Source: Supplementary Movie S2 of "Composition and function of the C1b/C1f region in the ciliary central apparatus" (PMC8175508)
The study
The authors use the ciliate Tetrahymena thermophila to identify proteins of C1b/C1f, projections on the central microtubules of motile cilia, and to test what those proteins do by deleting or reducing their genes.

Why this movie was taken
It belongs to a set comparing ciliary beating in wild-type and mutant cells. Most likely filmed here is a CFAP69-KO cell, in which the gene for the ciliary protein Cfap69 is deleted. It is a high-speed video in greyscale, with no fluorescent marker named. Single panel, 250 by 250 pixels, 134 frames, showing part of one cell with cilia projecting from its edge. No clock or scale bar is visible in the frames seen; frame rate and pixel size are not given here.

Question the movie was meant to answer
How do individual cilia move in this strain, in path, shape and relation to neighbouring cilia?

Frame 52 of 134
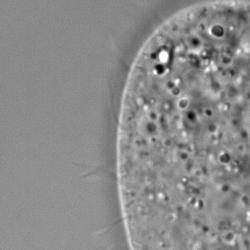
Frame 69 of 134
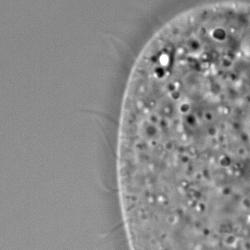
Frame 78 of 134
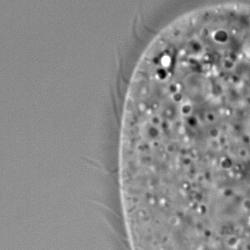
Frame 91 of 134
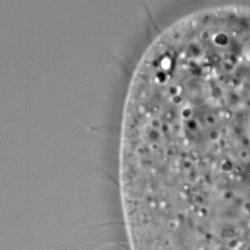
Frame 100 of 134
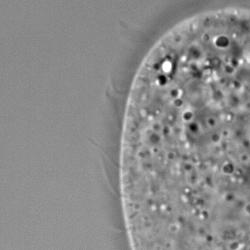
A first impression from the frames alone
A variable wait after the sweep lengthens the cycle while the return keeps a near-constant duration. When the mid-flank cilium's cycle lengthens from about 16 to about 26 frames, its return still takes roughly eight to ten, and once L-shaped it can straighten in about six. Much of the extra time is spent close to the cortex before a basal bend appears. This looks like a triggered switch with a variable delay rather than uniform slowing of dynein sliding. If C1b/C1f helps start the recovery bend, its loss could lower frequency this way; that link is a guess.

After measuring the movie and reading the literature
Long cilium beats stretch most phases, rarely pausing
In one mutant Tetrahymena cell the beat length of single cilia varies, and in 13 measured beats of three cilia the extra time was on average shared between sweep, turn-round and return, with a long near-stop at the turn in only 2 of the 13.

Several deciding tests could not be run: wild-type cilia were not separable and two movies were too short and mobile, out-of-plane motion was not measured, and there is one presumed CFAP69-KO cell. What follows concerns three cilia and 13 beats.

The first reader saw a flank cilium's beat lengthen from about 16 to 26 frames while its return stayed near eight to ten, and proposed a wait near the cortex before a triggered recovery bend.

After drift correction, kymographs along the cell edge show single cilia as zigzags. Period variation is real: cilium A 18 frames once and then 25 three times, C 14-23, B 26-35.

The division of the extra time is not as claimed on average. In A's longer beats the return also grows (11-13 against 10 frames), and a three-way split gives sweep, turn and return about two to two and a half extra frames each. Over 13 beats the elasticities on period are 0.95, 1.17 and 0.81. The reader named proportional stretching as a refutation, but the intervals are wide and the beats not independent.

Nor is a stop usual. At 14 of 16 turns the cilium is still for only one or two frames. After its fast sweep A continues in the same direction at 0.6-1.0 px per frame, its angle rising over frames 41-50.

Some results favour the reader. Two of 13 beats have six or more slow frames at the turn: B's longest, with a seven-frame hold, and C's longest, whose return is no longer than in C's 18-frame beat. Return depends only weakly on period within A and within C, and a wider definition of the turn makes its stretching disproportionate. The one long beat in the presumed SPEF2A mutant also kept its return, though it mostly lengthened its sweep. An occasional delay at reversal is therefore possible; a general rule is not supported.

Neighbours may matter: three of four close approaches of B fall at C's reversals and two of these mark C's shortest full beats, but the fourth falls in C's longest. Contact is seen only in projection.

The cause is untested. The paper reports rotatory beating and collisions without timing, in the text read and in Fig. 3A; the supplement searches add nothing. Fluctuating beats, noisiest at stroke reversal, are known in Chlamydomonas, and Tetrahymena cilia are reported to turn without pausing. Nothing here tests a role for C1b/C1f in starting the recovery bend; cpc1 flagella, at half frequency with normal waveform and restored by ATP, suggest general slowing instead.

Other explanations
1. Gated switch with variable delay (first reader). FOR: 2 of 13 beats with six or more slow frames at the turn, one of them with a 7-frame hold; apex elasticity 1.1-1.2 at every threshold; C's longest beat and Q keep their return length. AGAINST: 14 of 16 apexes barely stop; A's return is 11-13 vs 10 and its forward phase lengthens; pooled return slope 0.36+-0.07 is above zero. About 0.15 as main cause.

2. Neighbour contact times C's reversal. FOR: B comes within 6-9 px of C four times (near frames 9, 42, 79, 110); 3 of 4 coincide with C's reversals (9, 41, 76), and the two full beats with this meeting are C's shortest (15 and 14 frames). The paper says mutant cilia often collide. AGAINST: the fourth (110) falls in mid-sweep of C's longest beat; picking the two shortest of 6 beats has chance 1 in 15; contact is seen only in projection; no such link was established for A. About 0.3 as a contributor in C. Compatible with the main explanation.

3. Drift, rotation or focus artefact. FOR: steady drift, and A's amplitude grows over the movie up to frame 111 (10.9 to 19.2 px). AGAINST: C's periods alternate rather than trend. About 0.1 for periods, higher for amplitude.

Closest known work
Nearest opened: PMC7616081 (Wan & Goldstein, Chlamydomonas): fluctuating interbeat intervals, waveform noise largest at power/recovery transitions and smallest in recovery, per-beat area strongly correlated with period (direction of the correlation not read). Same: variable beats with variability near stroke reversal. Left as new: only a few measured beats in a presumed CFAP69-KO Tetrahymena cell.
PMC12517402 (opened): Tetrahymena ciliary tip gyrates with fast and slow strokes and no pause at the switch, unlike tracheal cilia. Same: mostly no stop. Differs: no per-beat phase/period analysis in the passages read.
PMC8175508 (opened; source): rotatory beat and collisions, no timing.
PMC7999657 (opened): C1b-less cpc1 flagella beat at half frequency with normal waveform; ATP restores frequency.
PMC3973360, PMC6197291: not opened, abstracts only (flagellar phase slips; isolated tracheal cilia).

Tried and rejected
Automated line-angle fit at A's base: jumps to neighbours, only frames 41-50 quoted. D's trace: leaves the ridge near apices, excluded. Contrast flip as proof of out-of-plane motion: seen in B and C, absent in A. Wild-type kymograph: cilia not separable. My first statement that extra time was mainly forward sweep: true for A split at the turn, not with the three-way split, so withdrawn as a general claim.

